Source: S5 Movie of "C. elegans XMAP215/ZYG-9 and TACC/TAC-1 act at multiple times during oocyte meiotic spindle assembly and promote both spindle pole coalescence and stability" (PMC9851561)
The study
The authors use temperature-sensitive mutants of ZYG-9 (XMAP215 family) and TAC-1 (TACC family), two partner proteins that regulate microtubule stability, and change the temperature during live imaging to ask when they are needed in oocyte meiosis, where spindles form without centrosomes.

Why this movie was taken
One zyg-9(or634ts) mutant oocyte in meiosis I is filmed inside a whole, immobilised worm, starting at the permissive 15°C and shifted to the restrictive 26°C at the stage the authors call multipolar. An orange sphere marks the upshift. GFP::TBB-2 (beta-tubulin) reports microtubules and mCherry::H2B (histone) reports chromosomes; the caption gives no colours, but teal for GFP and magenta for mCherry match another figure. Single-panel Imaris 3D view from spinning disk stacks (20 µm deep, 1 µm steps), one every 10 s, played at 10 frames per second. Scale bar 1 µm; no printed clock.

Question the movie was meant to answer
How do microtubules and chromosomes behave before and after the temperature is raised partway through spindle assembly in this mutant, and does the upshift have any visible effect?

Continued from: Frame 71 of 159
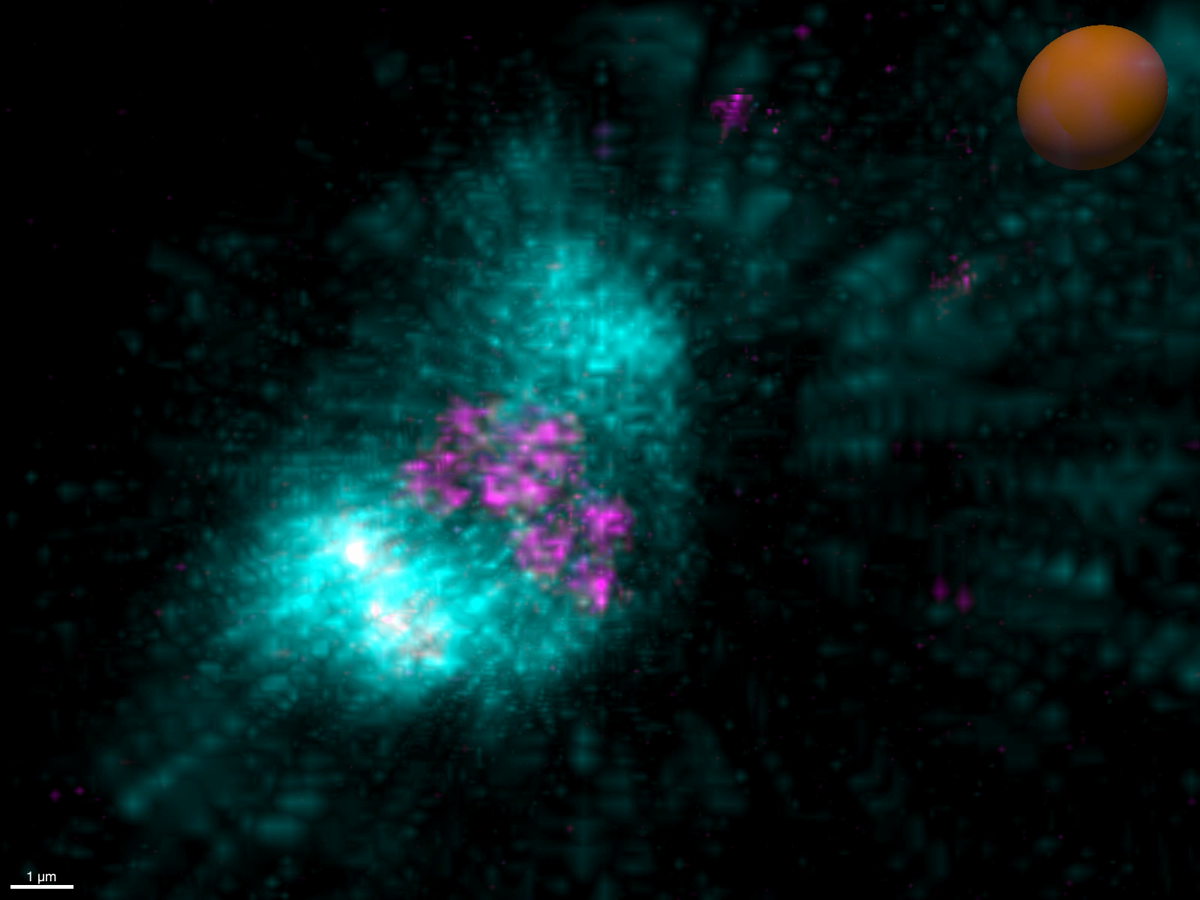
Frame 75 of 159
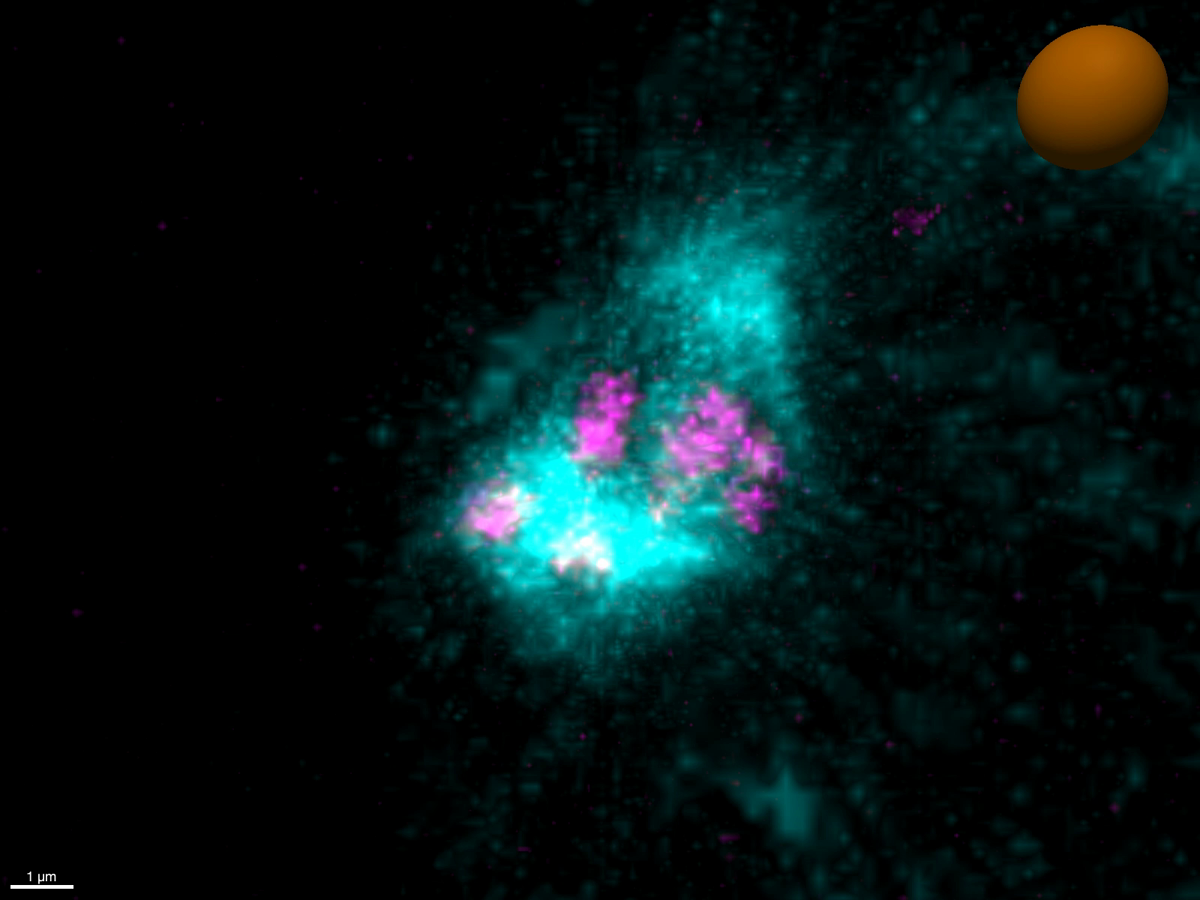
The spindle has still not congressed its bivalents, and two of them now clearly lie within or beyond the unresolved pole. I took the two bright regions there for possible tubulin foci, but both overlap mCherry::H2B and stay about 1–1.5 µm apart throughout, so chromatin accounts for much of that split. By the last frame one sits at the mass's outer edge, with a bright band of GFP::TBB-2 between it and the other bivalents. Microtubules are probably bundling around these chromosomes rather than converging on a point beyond them.

The remaining bivalents separate into distinct bodies over the first 20–30 s, several two-lobed and roughly aligned with the pole axis, which brings the total close to the expected six. They may be orienting before they congress, though a clearer view contributes.

The opposite pole persists as a broad cap. Pole separation falls from about 5.5 to just over 4 µm, but the oocyte jumps again in the last 10 s, so true shortening is uncertain. Weakened ZYG-9 could explain the unfocused pole, but so could delayed maturation.

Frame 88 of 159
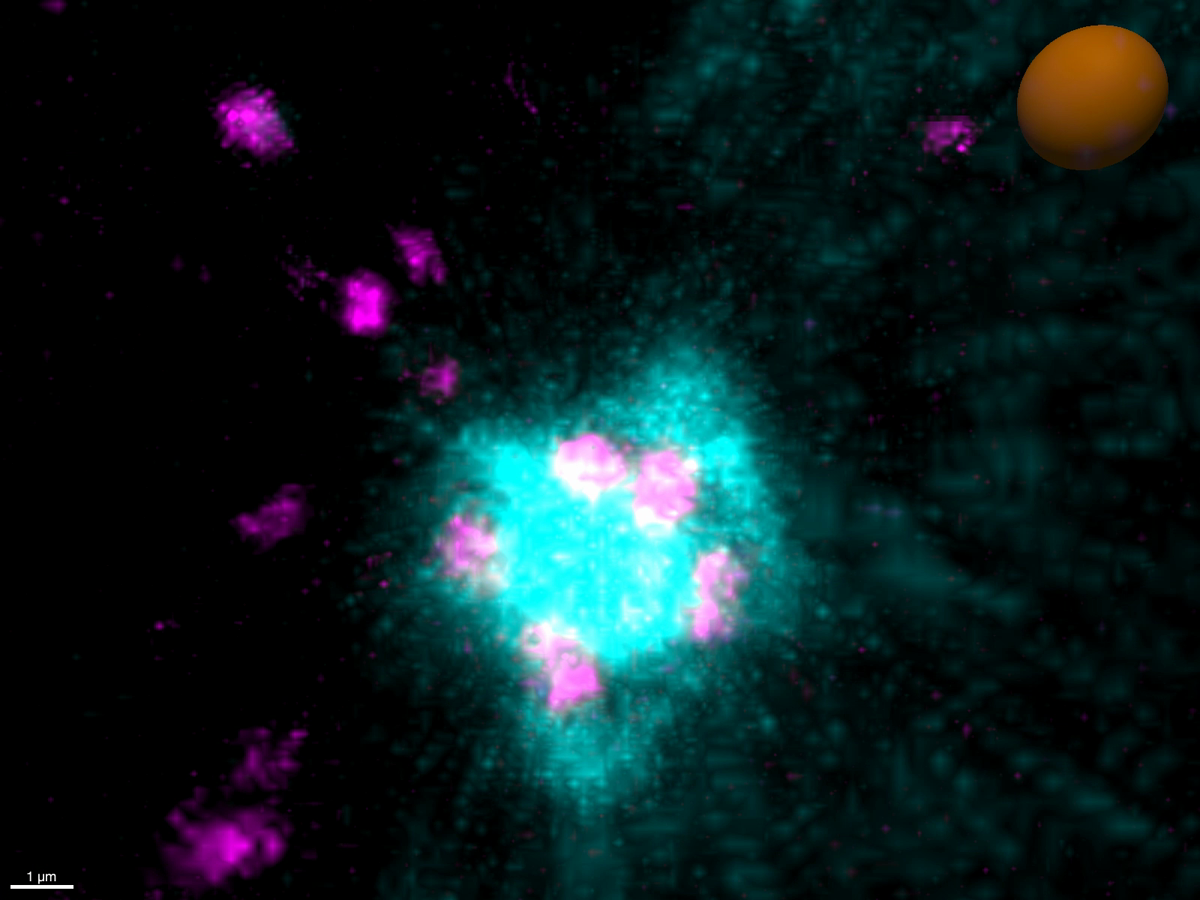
The spindle now appears as one broad microtubule mass with the bivalents around its rim, and its two-ended organisation is no longer clear. Over the first 40 s the unresolved end brightened and rounded up while the opposite cap persisted. During the next 50 s the cap dimmed and shortened into a side lobe, and the bivalents took up a loose ring about 4 µm across, which then held for 40 s. Five are distinct; a sixth may be hidden.

The poles may have merged, with ZYG-9 loss letting bundles collapse together. However, the neighbouring histone bodies also changed position as the cap faded, so the spindle has probably turned, and a view closer to the pole axis would stack the poles into such a mass. That would also make the "embedded" bivalents of the last note surface chromosomes seen in projection. An end-on ring could mark early congression, but faint lobes at the periphery leave a multipolar array possible.

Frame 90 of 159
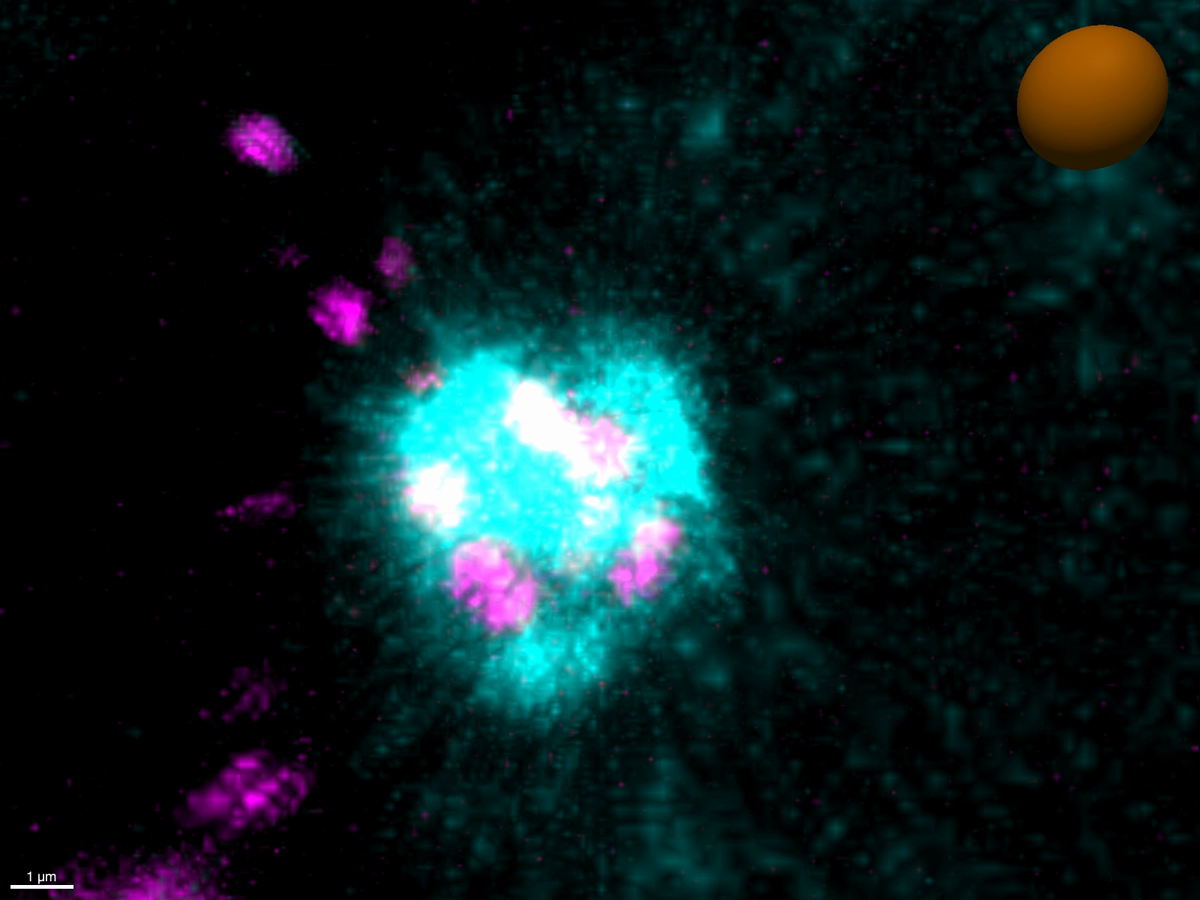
The spindle now looks more like a multipolar array than a single collapsed mass, because its microtubules are resolving into lobes outside the bivalents. Over 20 s the two faint GFP::TBB-2 lobes at the periphery became brighter and more compact, while the broad central mass extended past the bivalents on a third side, giving three concentrations roughly 3–4.5 µm apart. This weakens the merged-pole reading in the last note. Probably bundles are still gathering at several sites, as weakened ZYG-9 could allow, but most of these lobes were already faintly present, so a changed view may simply be exposing them.

The bivalents keep their ring order. The ring contracts from about 4 to 3.5 µm, but neighbouring histone bodies also draw closer together and the spindle shifts about 1 µm, so congression is not established. Small spots of mCherry::H2B overlap inside the ring could be the hidden sixth bivalent.

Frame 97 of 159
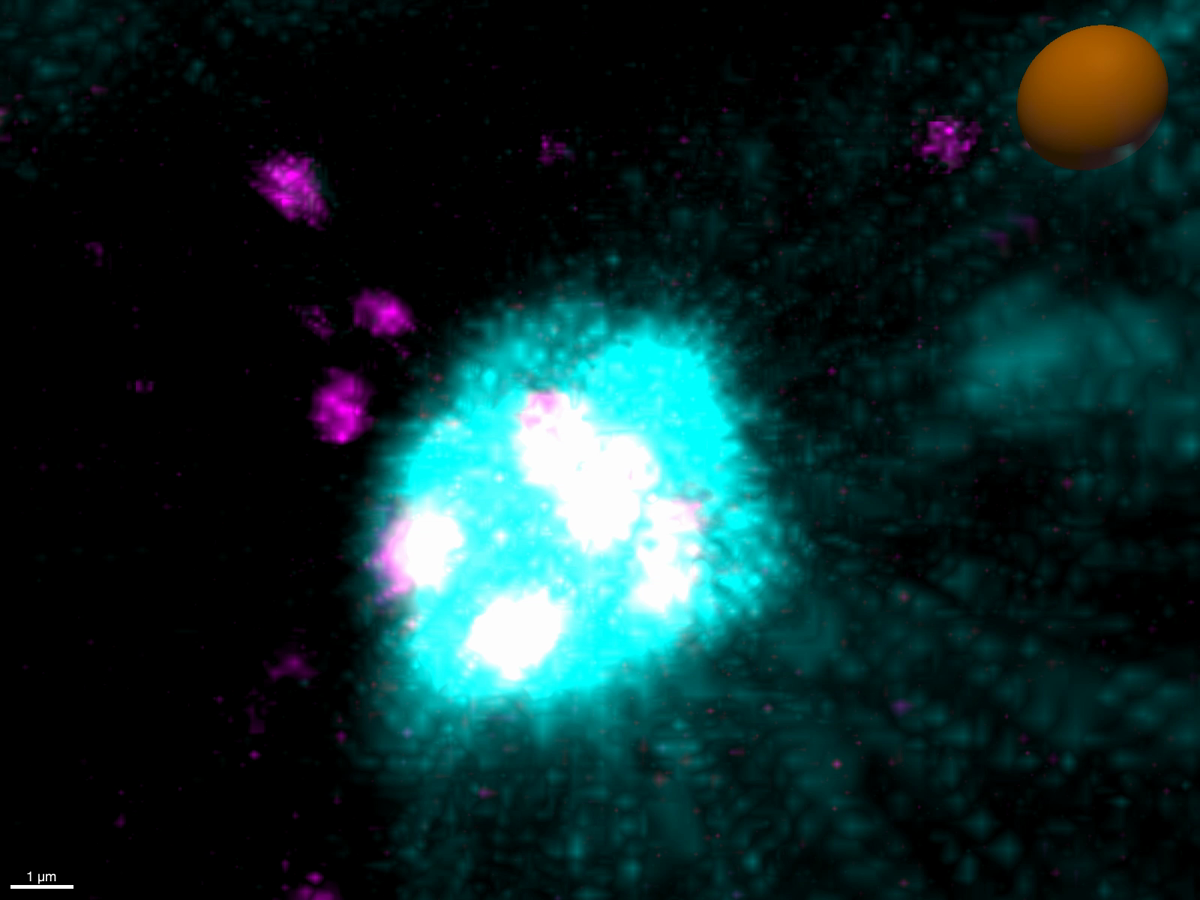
The spindle keeps its bivalents in order around its rim, but its separate microtubule lobes can no longer be told apart. Over about 70 s, GFP::TBB-2 signal filled the gaps between lobes, most clearly 30–50 s in, when the lobe beyond the lower bivalents joined the main mass. The result is a rounded array 6–7 µm across that overlaps every visible bivalent, with only one shoulder still prominent. Microtubules may be accumulating within the spindle, since ZYG-9 knockdown raises spindle microtubule levels in other work (PMC7328010). However, mCherry::H2B also spreads over about 60% more area in the same interval, which chromatin itself could not do, background tubulin brightens, and much of both signals reaches the top of the display range. Most of the filling-in is therefore probably extra brightness from a changed depth, which would hide distinct poles rather than show that they were lost.

The ring returns to roughly 4 µm, so the slight contraction in the last note was not the start of sustained congression. Two bivalents, with the small central histone spots, now blend into one patch, probably through overlap in projection. No anaphase separation is visible.

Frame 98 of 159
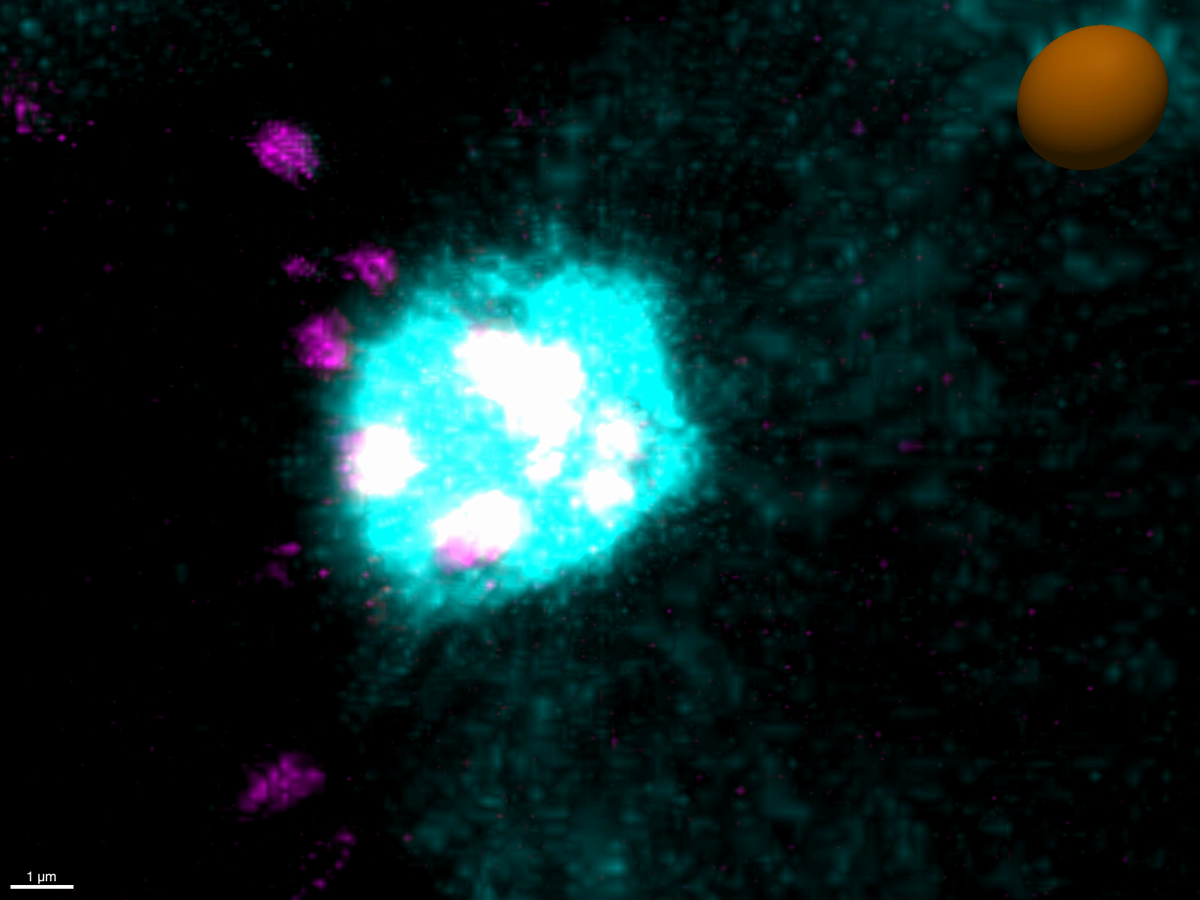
The spindle keeps the same organisation over these 10 s: a rounded microtubule mass with no distinct poles, enclosing bivalents that hold their order around its rim. The oocyte shifted again, by about 1.5 µm. The array and the bivalent spacing look roughly 10–20% smaller, but the neighbouring histone bodies closed up by a similar amount, so this is a changed view rather than spindle contraction or congression. The GFP::TBB-2 edge is crisper, with a blunt corner beyond one bivalent. That could be a weak gathering of bundles, but it is not a focused pole.

That bivalent, elongated before, now resolves into two histone lobes about 0.9 µm apart, probably its two homologues seen more nearly side-on. The other bivalents show no matching split, which argues against anaphase. A small mCherry::H2B spot has come clear of the merged patch, and may be part of the hidden sixth bivalent. Tubulin remains abundant minutes after the upshift, so any ZYG-9 defect here looks like one of organisation rather than gross microtubule loss.

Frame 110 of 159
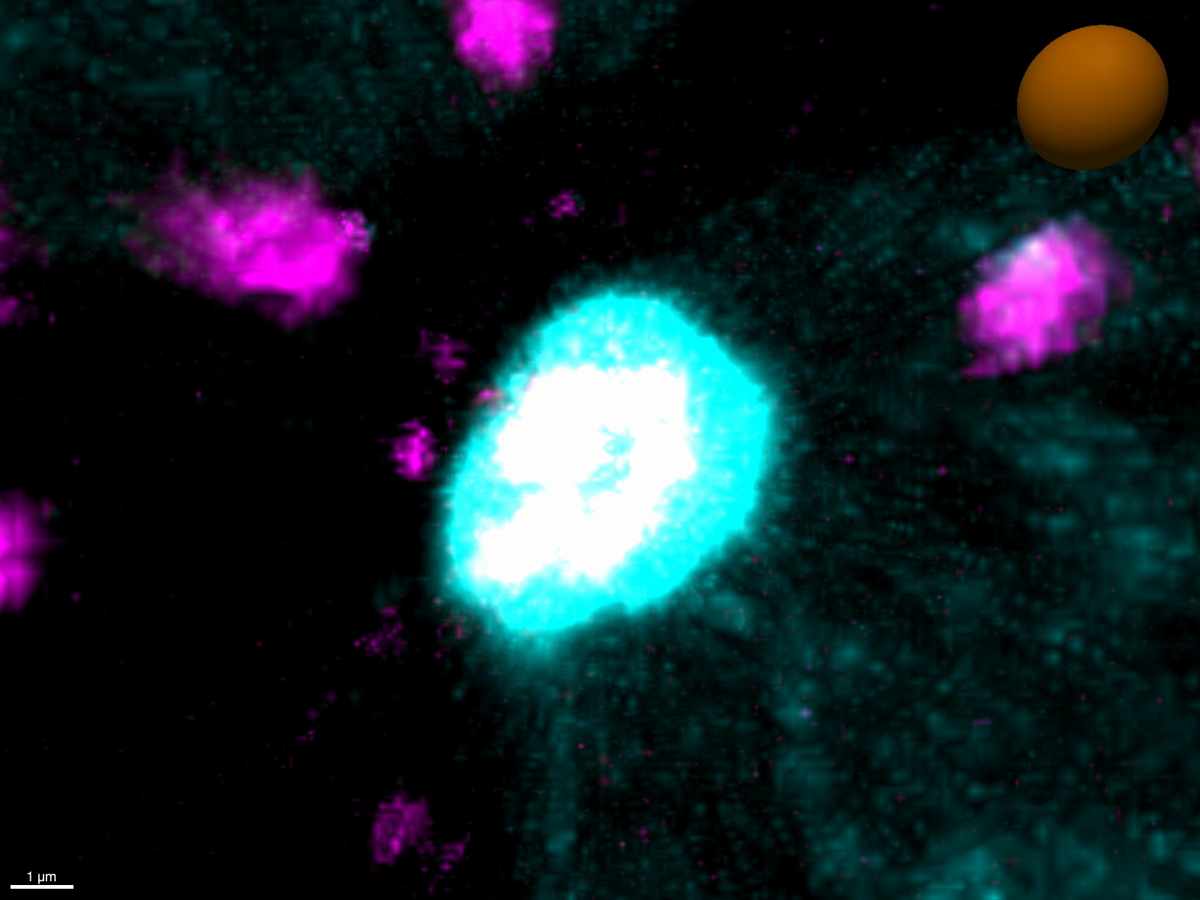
The spindle is compacting into a dense, smooth-edged array with no pole visible projecting from it, while its bivalents draw into a nearly closed ring. The blunt GFP::TBB-2 corners persist for about the first 60 s, then disappear as the array rounds into an oval roughly 6 by 4.5–5 µm, its area down by about a tenth. Those corners therefore did not mature into poles that this view can resolve. Both markers are now near saturation, so changes in microtubule abundance cannot be judged.

The bivalents keep their order. The two-lobed one joins its neighbours first, by about 60–80 s, and the two opposite it then blend together. The ring's overall reach shrinks only modestly, so the narrowing gaps partly reflect brighter signal, as the newly visible large neighbouring nuclei suggest. This could be congression into a plate seen end-on, or chromosomes held in a collapsed, poleless mass after ZYG-9 loss. Rounding alone does not show collapse, because the spindle in the study's upshifted control oocyte also shortens and rounds before its chromosomes part. No anaphase separation is visible.

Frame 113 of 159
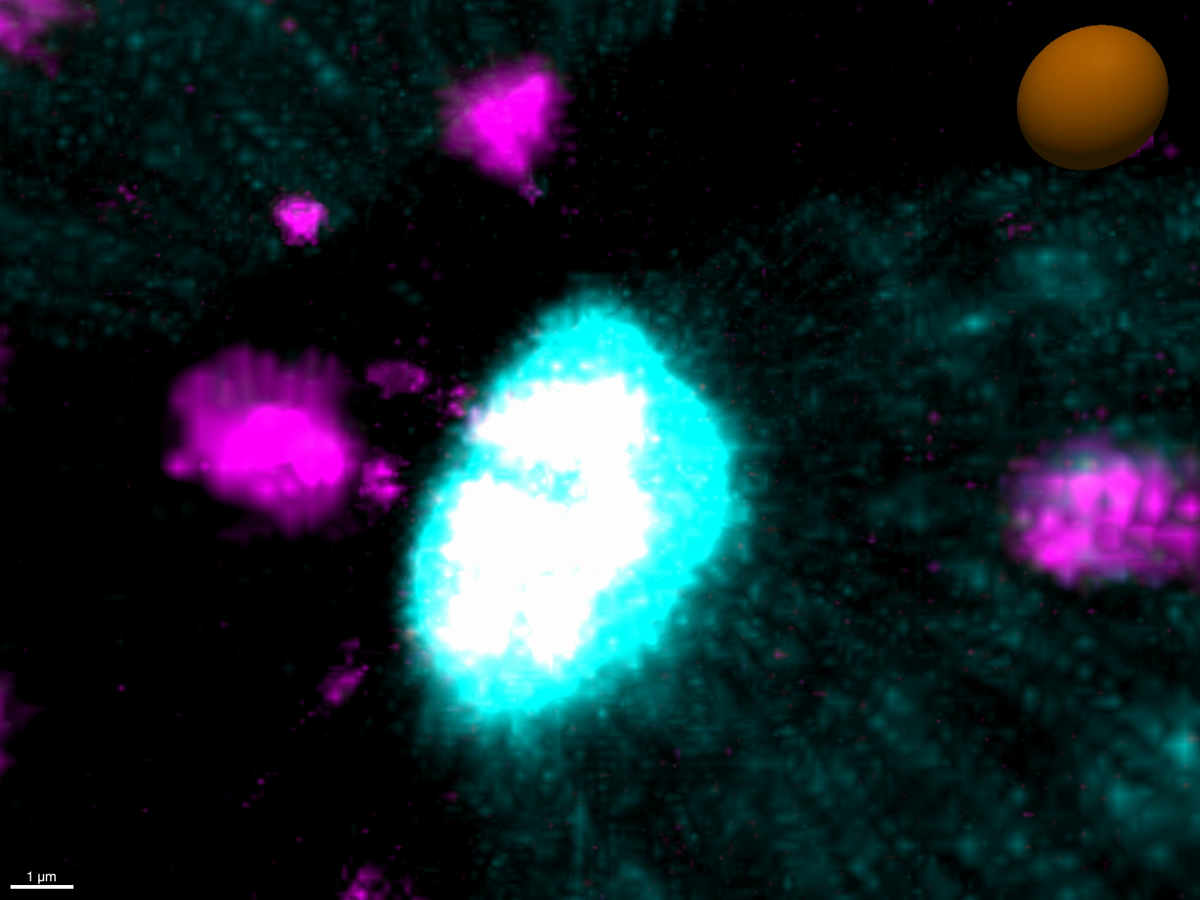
The spindle keeps its dense, rounded organisation for 20 s, then turns within the moving oocyte, exposing gaps among the bivalents that the last note saw closing. Until the last 10 s the bivalents held a nearly closed ring. The ring then opens on one side: a bar of mCherry::H2B separates from the larger group, staying joined along the opposite side, and a notch deepens at the group's far edge. The chromosome array lengthens from about 4 to 4.6 µm and the spindle from 6 to 7 µm.

The large neighbouring nuclei shifted by unequal amounts, roughly 1.5–3.5 µm, in the same step, so tilting probably explains most of this, not anaphase or elongation. Last note's narrowing gaps were therefore at least partly projection and saturated signal, which weakens the case for a tight metaphase plate.

GFP::TBB-2 now tapers to a blunt tip beyond the bar. This may be a weakly gathered pole seen more nearly side-on, but the opposite end stays broad, so bipolarity is not established.

